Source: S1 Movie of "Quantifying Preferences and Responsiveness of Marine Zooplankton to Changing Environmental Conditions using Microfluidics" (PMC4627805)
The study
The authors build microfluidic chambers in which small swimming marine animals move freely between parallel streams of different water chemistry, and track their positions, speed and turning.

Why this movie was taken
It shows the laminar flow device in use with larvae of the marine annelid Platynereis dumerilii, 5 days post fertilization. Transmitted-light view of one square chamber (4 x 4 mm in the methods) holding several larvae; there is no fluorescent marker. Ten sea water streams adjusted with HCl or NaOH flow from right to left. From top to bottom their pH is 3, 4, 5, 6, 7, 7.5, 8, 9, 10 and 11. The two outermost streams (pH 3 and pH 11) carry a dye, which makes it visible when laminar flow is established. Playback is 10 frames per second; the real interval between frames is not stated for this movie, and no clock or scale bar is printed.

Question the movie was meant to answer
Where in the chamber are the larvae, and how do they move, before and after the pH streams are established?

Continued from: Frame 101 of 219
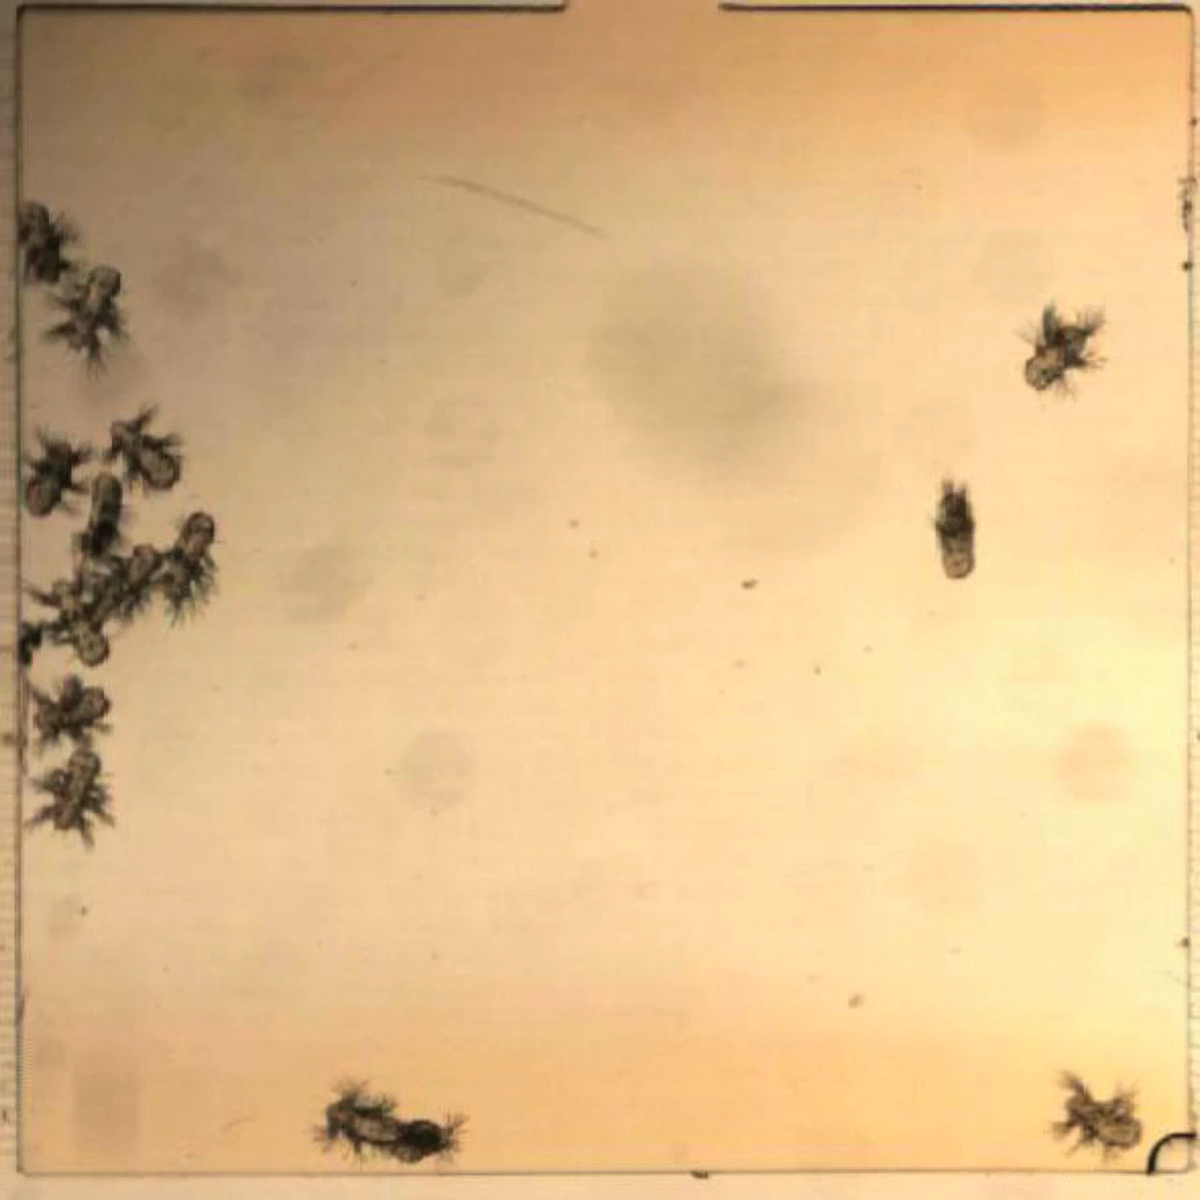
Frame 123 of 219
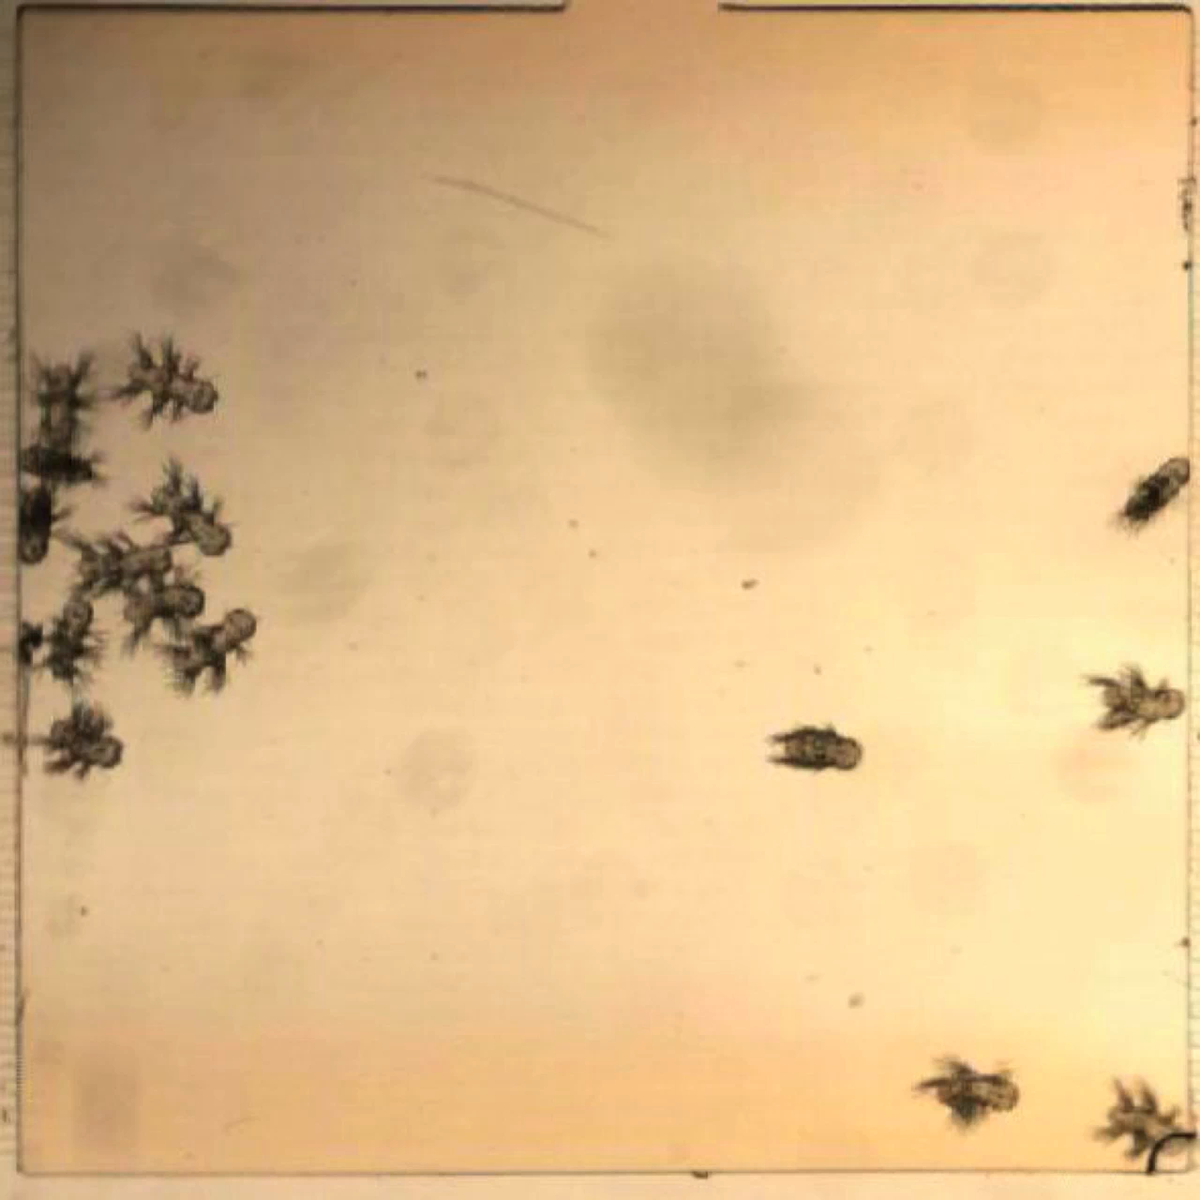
The downstream larvae are tightening toward mid-height and lining up with heads inward, against the flow. The two highest on that wall move down to the rest, and by the end most heads point upstream with chaetae still splayed. Steady ciliary effort could hold this heading, or the current could simply swing animals whose tails touch the wall. The two move down just after the acid band reached its widest, so acid avoidance is possible; but the dye stopped just short of them, and crowding explains the move too.

The others still swim and drift. An open-water animal, probably the slender one near the upstream side, is at one point carried well downstream and turns to face the flow. A splayed larva in upper open water drifts downstream until it appears to join the group. Folded larvae work upstream; one reaches the upstream wall.

One of the touching lower-wall pair runs to the upstream corner, while the other lifts away. Two larvae nevertheless end inside the alkaline band, so sorting by pH remains unproven.

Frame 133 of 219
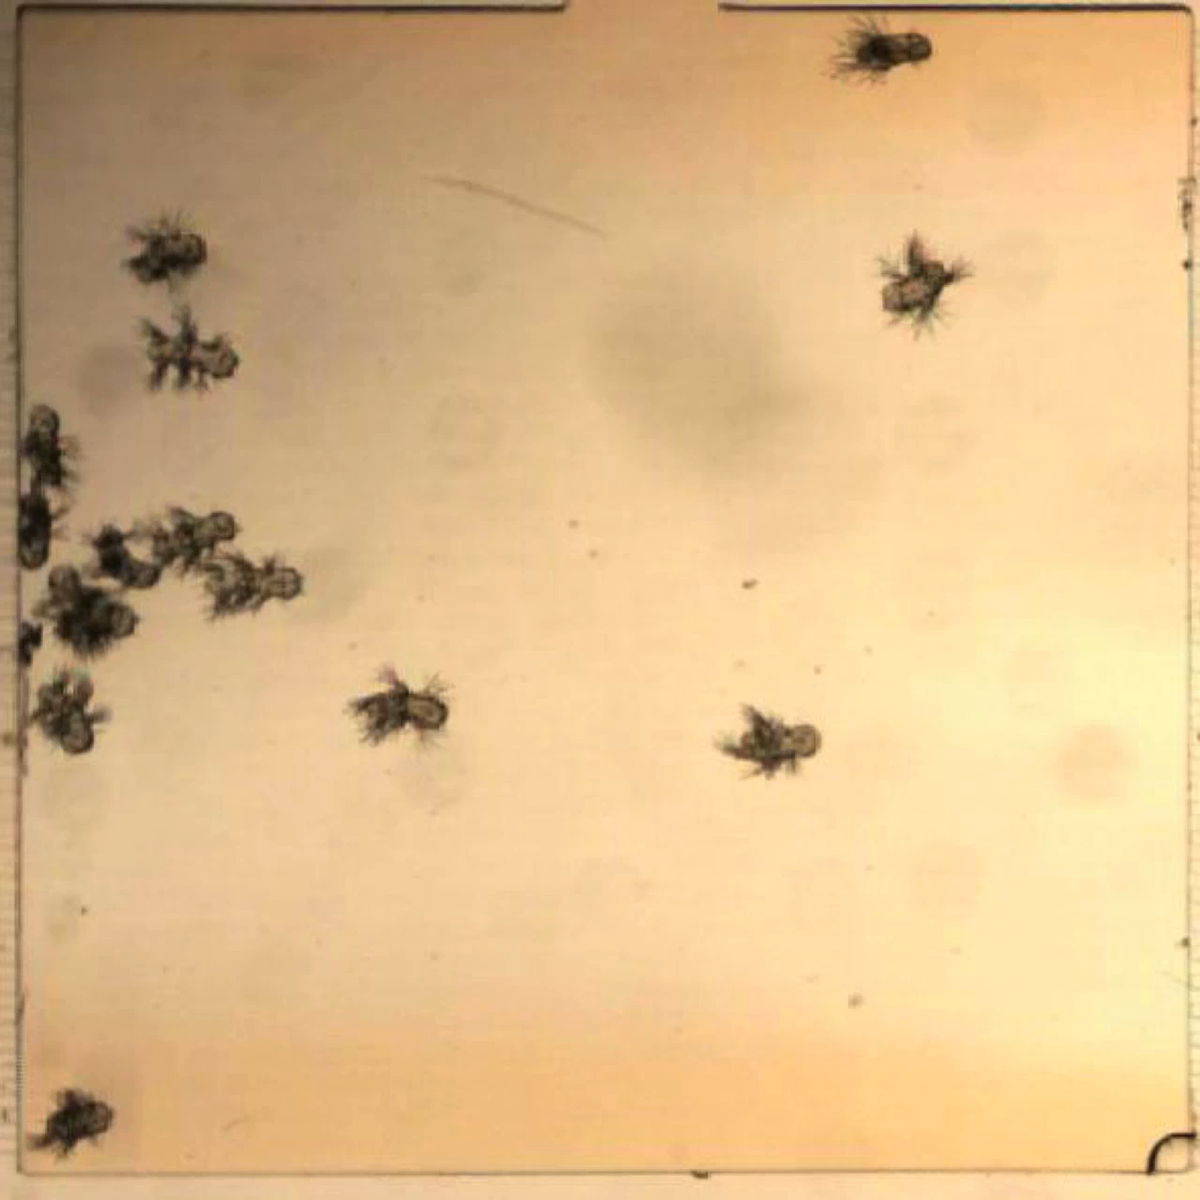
The larvae are crossing between the streams again, and one now enters the acid band. It cruises diagonally upward from the upstream wall, slows with its chaetae splayed, then swims into the visible upper dye and faces upstream close to the wall. It has probably met acid water, and for its last few frames here it has not yet turned back. Another leaves the downstream group and climbs above it, but stays short of the dye.

At the lower margin, the pair touches and separates. One larva dashes to mid-height; the other reaches the wall, then splays and slides tail-first to the downstream corner, so the current probably remains strong there.

Folding is no guarantee of progress: the open-water larva, still folded, first falls back tail-first, then nearly holds station before splaying and slipping again. Its ciliary thrust probably varies independently of posture. In the downstream group, two splayed larvae clear of the wall turn upstream and edge inward, favouring active steering over passive swinging about a wall contact.

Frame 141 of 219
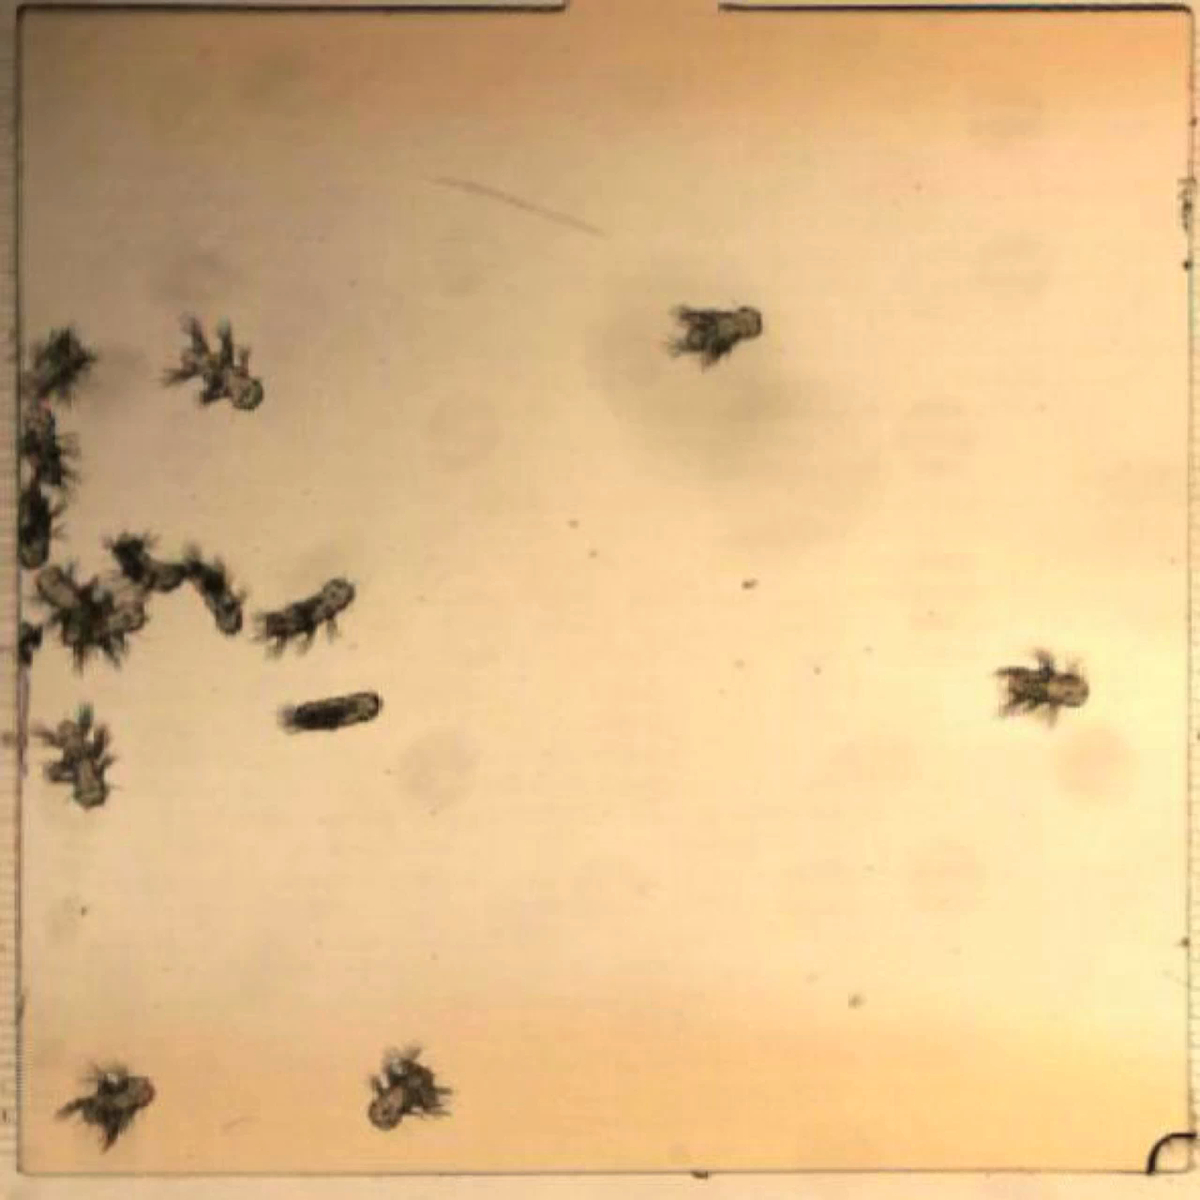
The larvae are making opposite choices at the two margins. The larva that had entered the acid band turns toward mid-chamber at once and leaves head-first with chaetae splayed, reaching the edge of the dye within a frame and moving on past it. It is carried downstream as it crosses, then turns upstream and nearly holds station well clear of the band. After only a few frames inside, this prompt head-first exit fits acid avoidance, though it is a single animal and could have turned back at the wall. Two others meet at mid-height and separate. One continues upstream; the other dives toward the lower margin, then moves very fast downstream inside the alkaline band, probably by swimming with the current. The corner larva stays there too, briefly folding and then splaying as it edges inward, so these two individuals show no alkali avoidance.

The open-water larva shows how closely posture and thrust can be linked: it folds while creeping upstream, splays as it slips back and touches a group member, then folds again and holds. One group member bends its trunk strongly, a muscular turn, while the highest larva drifts to the downstream wall.

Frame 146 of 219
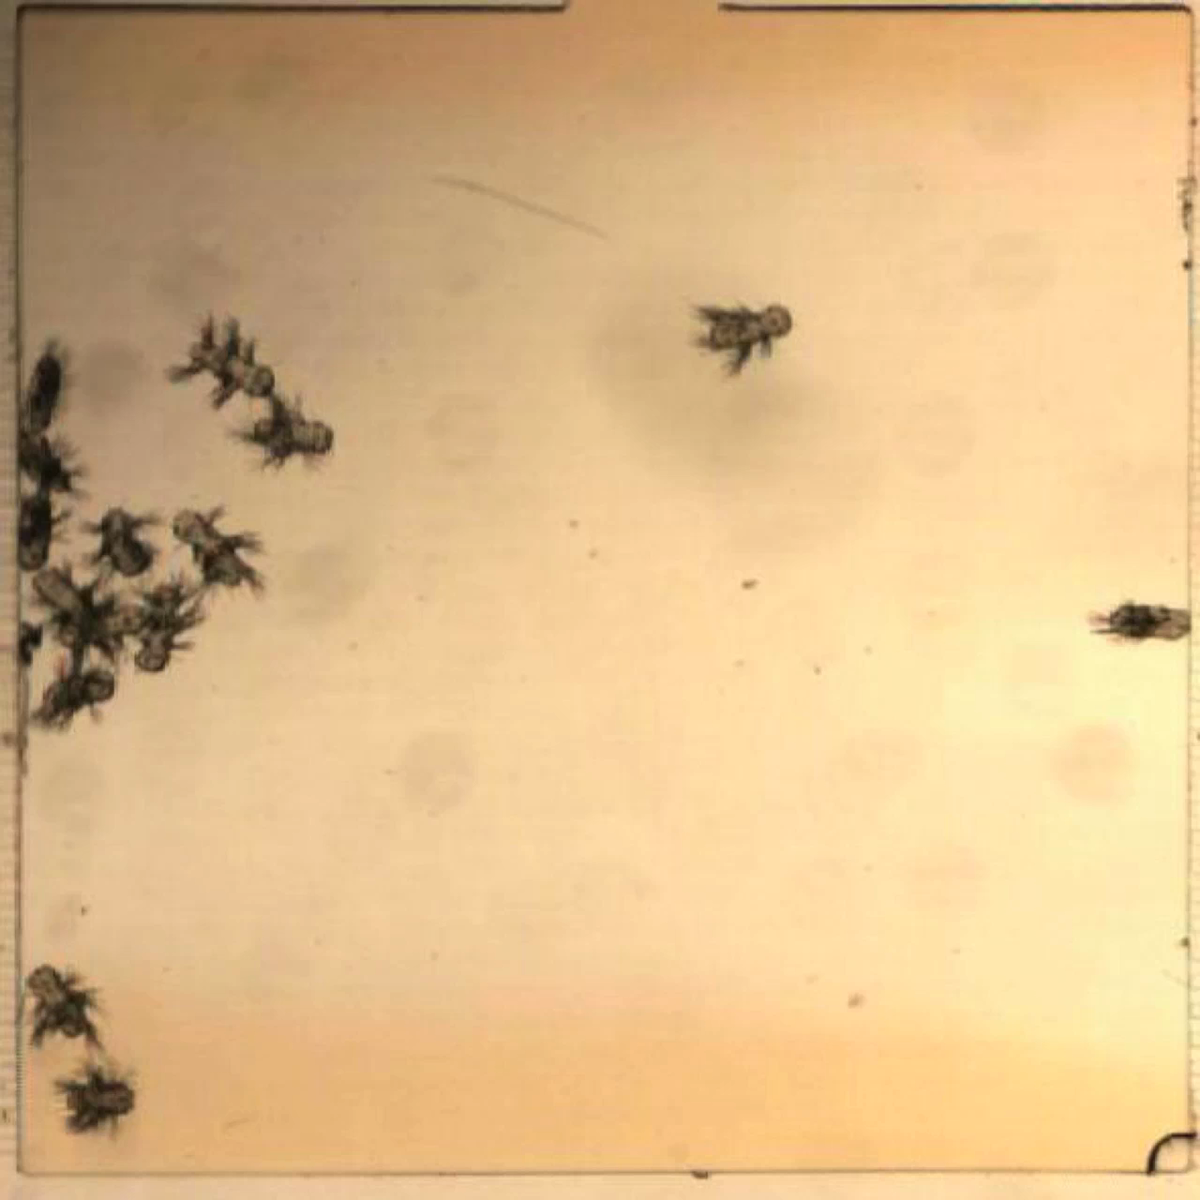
The larvae still gain ground in bursts and lose it to the current. The folded open-water larva, which had been holding beside the group, now cruises upward and upstream. It then splays and is carried back until it touches the upper larva near the downstream side. Its thrust has probably dropped below the flow, making this gain short-lived. Near the upstream side, another larva slips back even as it folds, then turns, pauses splayed and folds again to reach the wall. Folding alone does not guarantee progress.

The larva that left the upper margin edges upstream and nearly holds station without re-entering the tint, which is compatible with acid avoidance but still only one case. In the lower margin, one larva turns, lifts and slides to the downstream wall at the tint's diffuse upper edge, while its neighbour stays inside, so the larvae share no alkali response. The mid-height group packs tighter as the lowest member climbs into it and the leading one turns and slips back, probably through flow and contact.

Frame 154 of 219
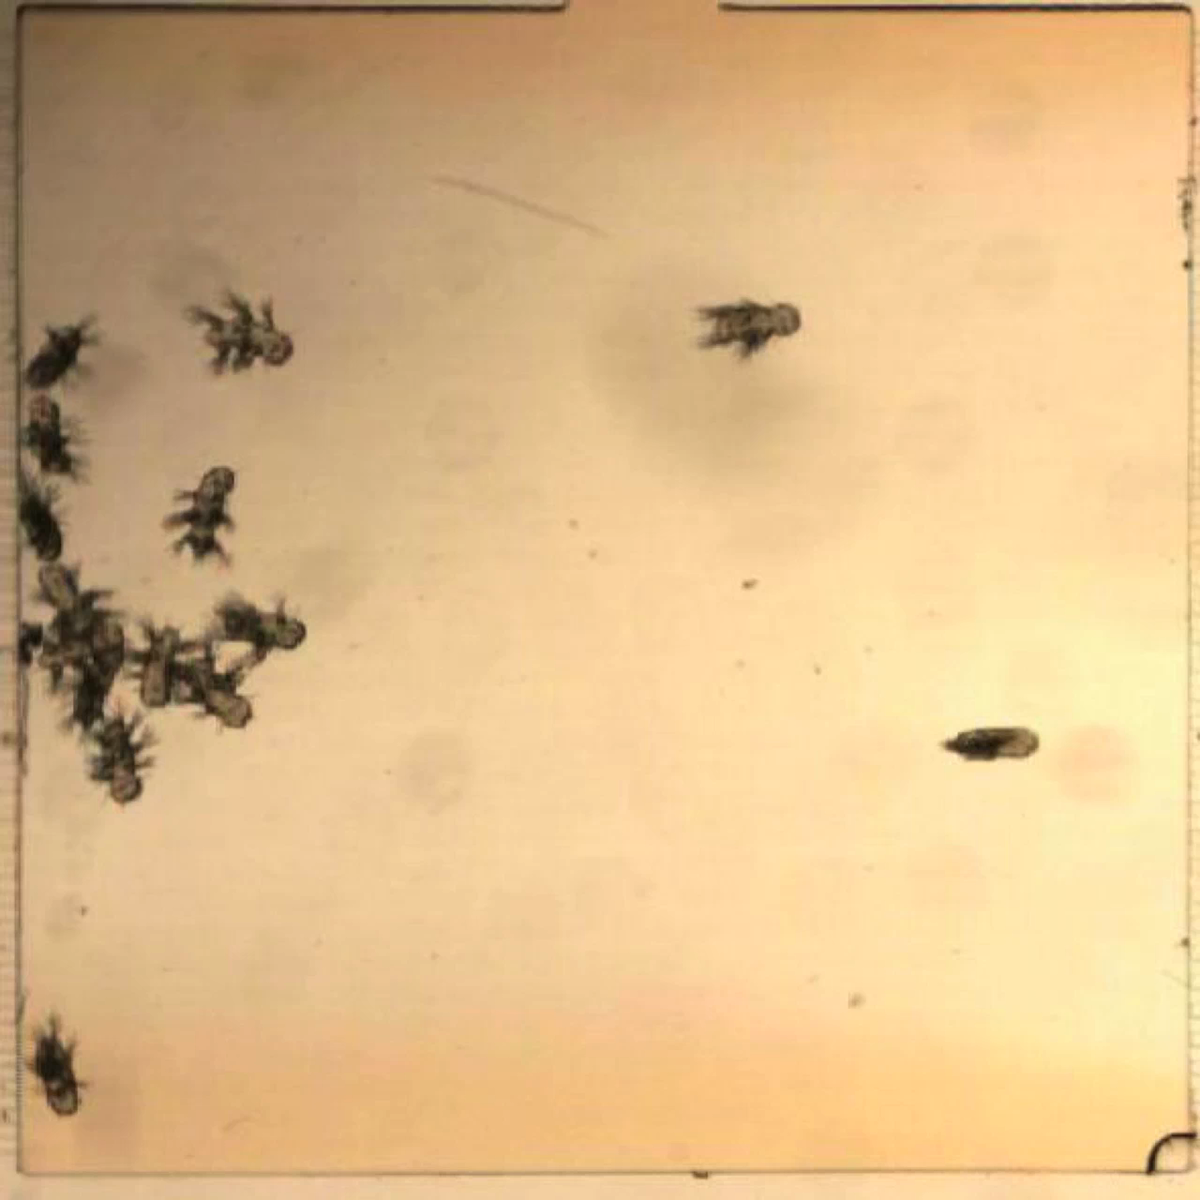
The larvae are holding station and joining the downstream group, which now contains most of them. The upper open-water larva stays in almost exactly the same place, within a small fraction of its body length, head upstream with its chaetae spread or only partly folded. Its ciliary thrust may balance the current, but such steadiness is also what a larva gripping the floor or roof, or tethered, would show. Other work finds that late nectochaetes live mostly on the bottom (PMC13641892) and six-day animals spin silk (PMC6223215). The larva at the upstream wall splays and turns, loses ground quickly, then folds and also holds, so animals in either posture can stay put.

Near the downstream side, the touching pair separates. One briefly folds, turns head-down and swims into the group, while a larva from the group turns the opposite way and lingers at its edge. Social attraction is possible, but flow and contact could also gather them.

At the lower margin, one larva climbs the wall head-first into the group; its neighbour turns upward, then back down, without leaving the tint. The group sits roughly where pH 7 to 8 should run, but larvae began collecting along this wall before either dyed stream was established, so pH preference is still unproven.

